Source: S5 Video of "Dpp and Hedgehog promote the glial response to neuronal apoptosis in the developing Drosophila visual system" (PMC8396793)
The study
The authors genetically kill cells in the retinal region of the Drosophila larval eye imaginal disc, which contains the photoreceptors, and test how glial cells behave and which signalling pathways matter.

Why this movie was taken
It is one of a set of time-lapse movies of wrapping glia, the glia that enwrap photoreceptor axons; others show an undamaged control disc and a damaged disc with normal JNK signalling. Here the disc is damaged (GMR-QF drives QUAS-rpr, a proapoptotic gene, in the retinal region) and Mz97-Gal4 drives both UAS-GFP and UAS-bskDN (dominant-negative JNK) in wrapping glia. Only GFP is shown, as white on black, marking wrapping glia; photoreceptors and dying cells are not labelled. Confocal imaging of a cultured disc, single panel. The printed clock runs from 0 to 272 min over 35 frames (about 8 min apart if evenly spaced). Scale bar 50 µm. The viewing plane and orientation are not stated.

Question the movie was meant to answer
What do the shape and behaviour of wrapping glia look like over time in a damaged eye disc when JNK signalling is blocked in these cells?

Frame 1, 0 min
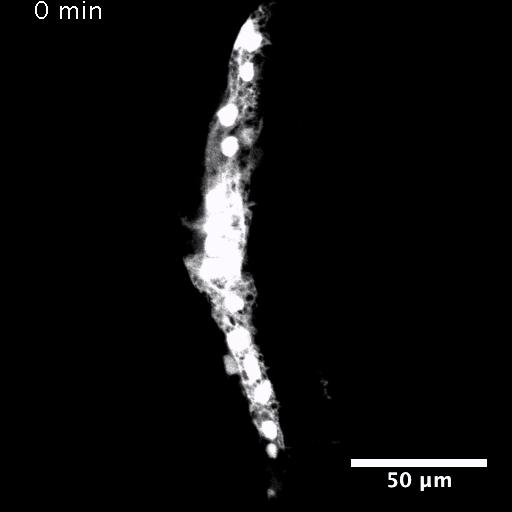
Retinal glia normally migrate into the eye disc through the optic stalk and settle beneath the retinal epithelium; those that meet new photoreceptor axons differentiate there into wrapping glia, switch on Mz97 and ensheath the axons toward the brain (PMC5042436). Here, reaper is killing cells in the retinal region, so the glia face dying photoreceptors. Drosophila glia can also clear neuronal debris, and after axon injury elsewhere in the nervous system JNK helps them switch into a reactive, engulfing state (PMC5303877). Dominant-negative Basket blocks JNK in the glia themselves, so the movie asks which shapes and movements they still manage without it. The dying cells are unlabelled, so engulfment cannot be read directly.

At the start, the glia form a continuous, narrow layer about 175 µm long within the field and mostly 10–20 µm wide, probably the disc's basal glial layer seen edge-on. Compact bodies 6–8 µm across, probably somata or GFP-rich nuclear regions, line up along it, joined by fainter, lacy cytoplasm and membrane. In the middle several crowd together, too saturated to separate. Small unlabelled holes already pit the lacework and could be vacuoles, engulfed material or gaps where axons pass. The cells are not smooth: a short branched process and a broader, sheet-like flap project from one side of the central cluster, with finer spikes opposite. One frame cannot show whether these are motile.

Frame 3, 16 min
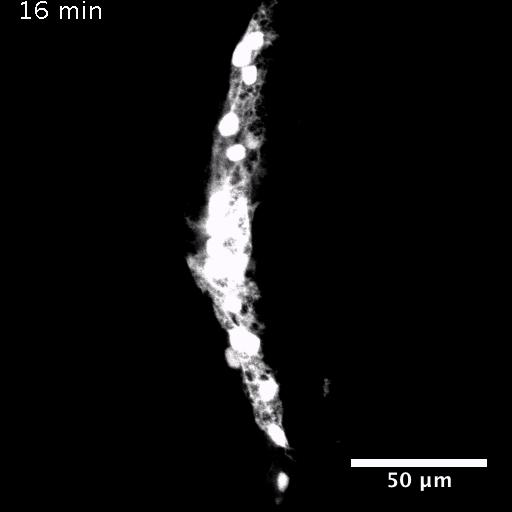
Blocking JNK has not frozen these glia: individual cell bodies move within the layer while its overall architecture holds. Below the central cluster, an elongated body travels about 8 µm toward its larger neighbour and by 16 min abuts or overlaps it, leaving lacy cytoplasm with enlarged holes behind. At that same end of the layer, the small outermost body moves the opposite way, about 12 µm and mostly in the last 8 min, opening a gap. The bodies on the other side of the cluster shift only 2–3 µm. Opposite directions rule out simple tissue drift. Somata or nuclei are probably being pulled along existing processes by the cytoskeleton, although cells passing through the focal plane could contribute, and the outermost body could be a cell fragment.

The branched process and sheet-like flap persist with little remodelling, so they look like fairly stable protrusions on this timescale. The holes change shape, but without a debris marker that is not evidence of engulfment.

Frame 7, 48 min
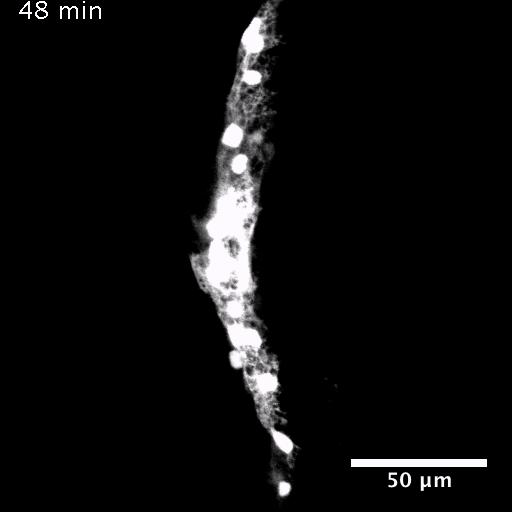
The JNK-blocked glia keep shifting their cell bodies slowly along a layer that stays intact. Two bodies between the central cluster and the layer's upper end move about 4 µm toward the cluster, while the pair at that end moves roughly 5 µm away, opening a gap beside its neighbour. These opposing movements support cell-by-cell repositioning along retained processes, probably actomyosin- or microtubule-driven.

At the lower end, the second-to-last body becomes spindle-shaped and shifts a few micrometres outward, mostly in the last 8 min. Faint GFP now bridges it to the outermost body, making a detached fragment less likely than a cell still linked by thin cytoplasm.

Inside the cluster, a GFP-poor space widens progressively to about 7 µm. It could be a vacuole, engulfed material, or simply neighbouring cells parting. The branched process and flap persist, with no new long extensions, so remodelling remains modest.

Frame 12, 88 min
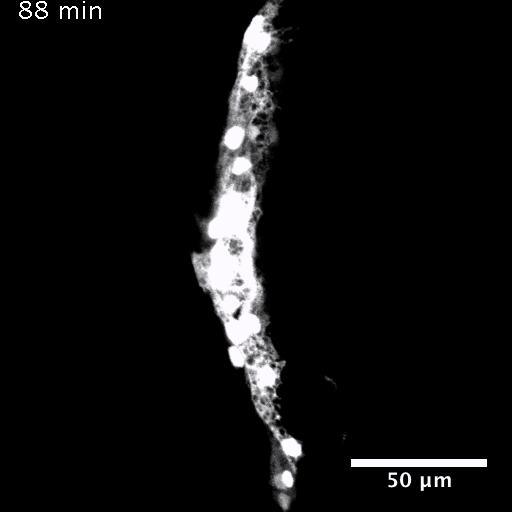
The JNK-blocked glia keep repositioning locally while the lacework below the central cluster becomes more clearly honeycombed. Rounded GFP-poor spaces there, mostly 2–3 µm across, sharpen and become modestly more numerous, clearest from 72 min; similar spaces were present from the start, and toward the upper end they do not increase. They may be vacuoles or phagosomes containing unlabelled debris, or spaces where axons pass, though culture stress or a focal shift could look similar. An angular gap that opens beneath the cluster from 56 min looks more like cells parting. The cluster's own large space has stopped widening.

At the lower end, the spindle-shaped body rounds up and advances about 4 µm outward, while the outermost body reverses and comes back about 3–4 µm, mainly between 56 and 72 min. Faint cytoplasm spans them, so contraction or transport along a shared or overlapping process is plausible.

The uppermost cells extend thin, filopodium-like processes up to roughly 10 µm long, which have shortened by 88 min. Blocking JNK therefore has not abolished exploratory protrusion. The flap remains stable, but the branched process beside it shrinks and dims to a short wisp about 5 µm long, so it too is being remodelled.

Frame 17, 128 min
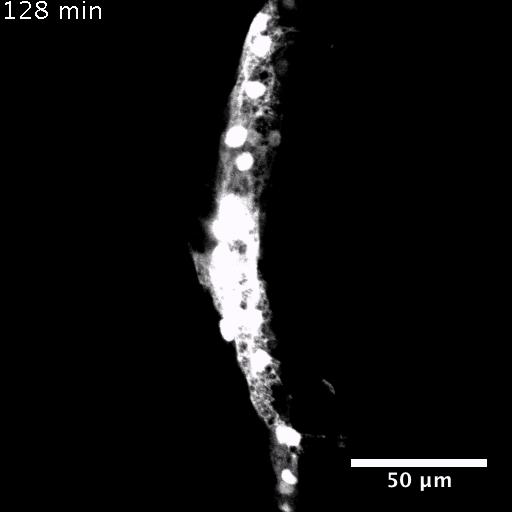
One GFP-positive body runs quickly along the lower end of the JNK-blocked layer while bodies nearer the central cluster are drawn toward it. A dim body beside the outermost one brightens at 112 min, lies midway along the faint bridging cytoplasm at 120 min and abuts the spindle-shaped cell by 128 min: about 15 µm in 16 min, so that apparent cell now holds two overlapping bodies. Probably a soma or nucleus is sliding along an existing process; in cultured discs, wrapping-glia nuclei are known to migrate up and down along axons (PMC5042436). JNK activity is evidently not essential for this.

Higher up, the small body on the layer's flank moves about 10 µm toward the cluster, mostly after 104 min, the body below it about 6 µm, and the spindle-shaped cell about 3–4 µm. Reeling-in along processes fits, although local tissue shrinkage could add to it. The angular gap beneath the cluster narrows to about 2 µm but stays open while moving inward with its neighbours.

The branched process beside the flap disappears, leaving a smooth bulge, and the flap's corner sharpens into a point. A thin, beaded process, about 9 µm long, appears beside the spindle-shaped cell from 120 min, pointing toward separate GFP about 15 µm away that was already present. Growth and an existing process coming into focus are equally likely. Rounded spaces persist, still without evidence of what they contain.

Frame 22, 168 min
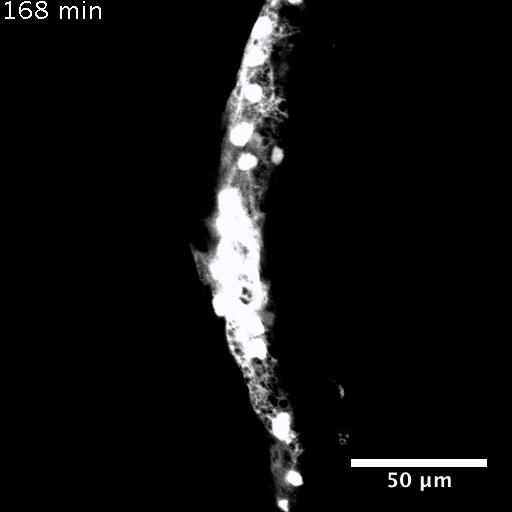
The JNK-blocked glia keep gathering toward the central cluster from below. The small flank body moves about 9 µm along the cluster's edge, making roughly 20 µm since 88 min, while the next body and the two overlapping bodies at the lower end each follow by about 4–5 µm, the former now abutting the cluster. The overlapping pair is two-lobed until 160 min, with the inner lobe edging toward the cluster, then compacts. Reeling-in along processes still fits. The neighbour beyond does not join in: it swings about 6 µm sideways by 144 min, then partly returns, suggesting looser attachment or independent motility.

Inside the cluster, the first GFP-poor space shrinks by about two-thirds while a second one widens to roughly 4 × 7 µm, crossed by GFP strands. The second incorporates the angular gap that lay beneath the cluster, now enclosed as the lower bodies close in, so at least part of it is a space between cells rather than a vacuole. A thin GFP rim also encloses a rounded 4 µm compartment beside the pair by 168 min, which could be a vacuole, wrapped material or another enclosed gap.

The beaded process withdraws or leaves focus by 160 min while the GFP beyond it remains. Short branched protrusions become clearer near the upper end, so fine-scale remodelling continues without JNK. A dim body on the flank above the cluster brightens steadily.

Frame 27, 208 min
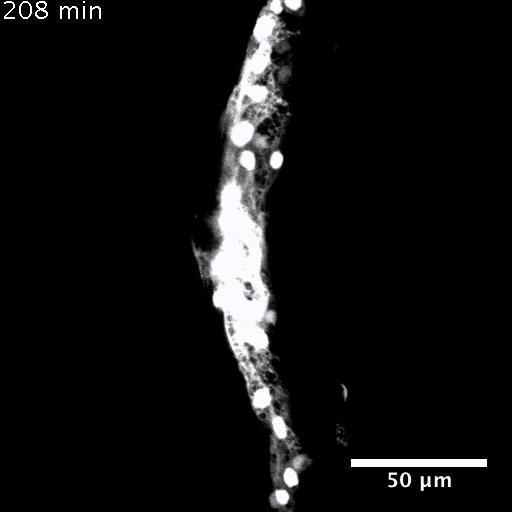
Two JNK-blocked glial bodies that had been overlapping separate below the central cluster. Their combined outline broadens at 176 min, is clearly two-lobed again by 184 min and splits by 192 min. One body climbs about 10 µm toward the cluster while the other stays near the starting point, leaving their centres about 12 µm apart by 208 min. Because a second body joined this site between 112 and 128 min, two somata or nuclei sliding past each other along retained processes fits best, although saturation hides which of the two climbed. Division is unlikely: no division was seen among wrapping-glia nuclei followed for hours in cultured discs (PMC5042436).

The rounded compartment beside them is lost as the body moves past, so it may have been a temporary gap rather than a lasting vacuole or engulfed item. The flank body has largely stopped advancing, so the gathering is not uniform.

Toward the upper end, a patch of clustered rounded spaces becomes more conspicuous above the cluster, though such spaces are no more numerous there overall and fine branches remain. Several dim bodies appear or brighten along the same side of the layer. A small tilt or focal shift could reveal them, or cells already there could be switching on Mz97, as new wrapping glia do in place in cultured discs (PMC5042436); the movie cannot separate these.

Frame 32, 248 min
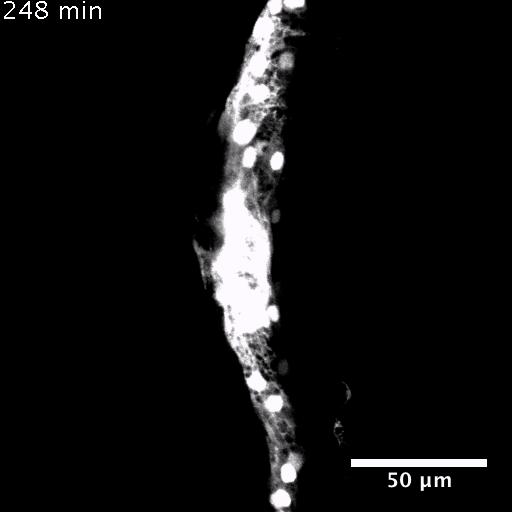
The JNK-blocked glia resume gathering toward the central cluster from below. The pair that separated earlier now travels together: the lower body moves about 9 µm, mostly by 232 min, rounding up from its elongated shape, while the upper moves about 6 µm. Their centres end about 10 µm apart, so the trailing body has partly caught up, consistent with both being drawn along shared or adjoining processes. Ahead of them, a body at the cluster's lower edge merges into its outline, leaving lacy cytoplasm behind. The two outermost bodies and those toward the upper end move only about 2 µm or less, so the pull appears local rather than a contraction of the whole layer.

Inside the cluster, the second GFP-poor space narrows and is increasingly crossed by GFP. Neighbouring cells packing closer together could explain this, as could a focal shift or rising GFP; it does not demonstrate digestion of debris. Dim bodies brighten gradually along one side, which could reflect a focal shift or cells in place switching on Mz97, and gives no sign of cells migrating in. The flap persists but has thinned into narrow strands, and only a smooth, hazy bulge marks where the branched process had been, so these protrusions are not permanent.

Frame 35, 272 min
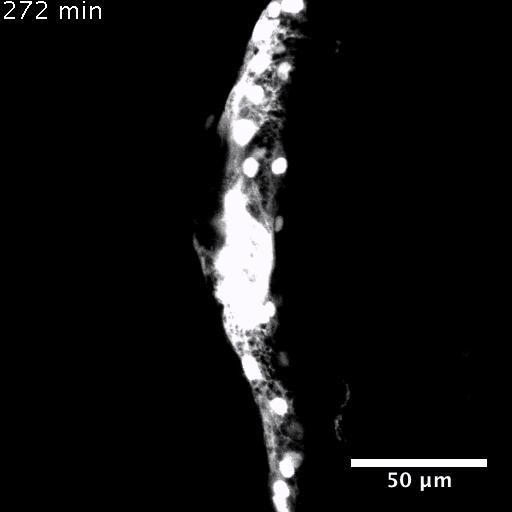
The JNK-blocked glia finish the movie still moving bodies individually inside an intact layer. The pair below the central cluster separates again: the leading body climbs about 5 µm toward the cluster and elongates, while the trailing one drifts about 2 µm outward, stretching their spacing from about 10 to 17 µm. This weakens the idea that they are drawn together along one process. Above the cluster, a body moves nearly 4 µm toward it and rounds up, and its neighbour follows by about 2 µm, so movement toward the cluster now occurs on both sides. The outermost body also moves inward about 4 µm as another appears behind it, perhaps entering from beyond the field.

The cluster's GFP-poor spaces shrink further, consistent with tighter packing or a focal shift. Below it, the honeycombed cytoplasm persists, its contents unknown. Across the movie, glia without JNK signalling keep local motility and fine protrusions but show no clear layer-wide migration; whether JNK loss limits them requires the comparison movies.

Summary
Wrapping glia normally ensheath photoreceptor axons, and Drosophila glia can also clear dying neurons. After axon injury, JNK promotes their reactive state (PMC5303877). Here reaper kills cells in the retinal region while bskDN blocks JNK in the glia. The glia remained one narrow, continuous layer for 272 min, while individual cell bodies moved along it, often in opposite directions, a few micrometres at a time but up to 20 µm or more in total.

By 48 min, gaps had opened between bodies. Rounded GFP-poor spaces, present from the start, became sharper and about half again as dense below the central cluster. From about 88 to 168 min, bodies below the cluster gathered toward it, one by about 20 µm, probably drawn along processes. A GFP-positive body ran about 15 µm inward at 112–128 min, overlapped another, and two bodies separated there at 176–192 min; inward movement resumed by 248 min. The saturated cluster lengthened from roughly 32 to 50 µm as bodies joined it. Thin protrusions formed and shortened near the upper end. The branched process shrank from about 8 µm and was gone by 128 min, and the broad flap thinned into strands late. Total GFP signal rose steadily by about 30%.

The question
The movie answers partly. JNK-blocked wrapping glia in a damaged disc keep a cohesive, elongated layer with compact bodies, lacy cytoplasm and few long side processes (0, 128 and 272 min). They remain motile: bodies shift locally (16 and 48 min), run along the layer (112–128 min), gather at the cluster (128–168 and 248 min), and extend fine protrusions (by 88 min). Such shuttling resembles the movement of wrapping-glia nuclei along axons seen in other cultured discs (PMC5042436). No layer-wide migration or wholesale change of shape is visible.

The movie alone cannot show whether JNK loss reduces a damage response. In the paper's control movie, glial processes converge on a bright point well outside the layer, probably toward the optic stalk; neither the damaged disc with normal JNK nor this one shows that in the plane imaged. The normal-JNK glia also shift bodies within the layer, but a spray of longer branched processes leaves their cluster. With one disc each, these differences are suggestive only. In a different eye-disc model, altering JNK within glia had no major effect on their migration (PMC5360344), so retained motility is unsurprising. Engulfment is not shown, since debris is unlabelled. Saturation hides cell boundaries in the cluster, and focal shifts affect which bodies are seen.

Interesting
1. Honeycombed cytoplasm is present at 0 min, becomes more prominent below the cluster and persists at 272 min. Comparable spaces are sparser in both companion movies at the same magnification. Glia might still take up debris without JNK but digest it slowly; culture stress, axon gaps or differences in imaging plane are alternatives. Confidence is high in the spaces, low in their cause. Test with a cleaved-caspase or photoreceptor marker, a lysosomal dye and undamaged bskDN discs.

2. Bodies gather at the cluster, mainly from below. It could be an anchoring site or a local source of attraction, nuclei could be travelling along axons, or the tissue could be contracting; the independent run at 112–128 min argues against contraction alone. Confidence is moderate. Test with sparse multicolour labelling, a nuclear marker, 3D tracking and myosin inhibition.

3. Dim bodies along one side brighten gradually, above the cluster from about 136 min and beside it late. They could be cells switching on Mz97, as new wrapping glia do in place without dividing (PMC5042436), or cells entering focus. GFP also rises in both companion movies, so general GFP accumulation could contribute and JNK loss need not be the cause. Confidence is high in the brightening, low in its cause. Test with a Repo-driven nuclear marker and z-stacks.

4. GFP-positive fragments lie about 20 µm from the layer and change from specks into thin curved strands from about 88 min; a beaded process about 9 µm long briefly points toward nearby GFP around 120–128 min. They could be distant glial processes, shed membrane or another Mz97-expressing cell. Confidence is low. Test with deeper z-stacks, a membrane marker, and Repo and haemocyte staining.

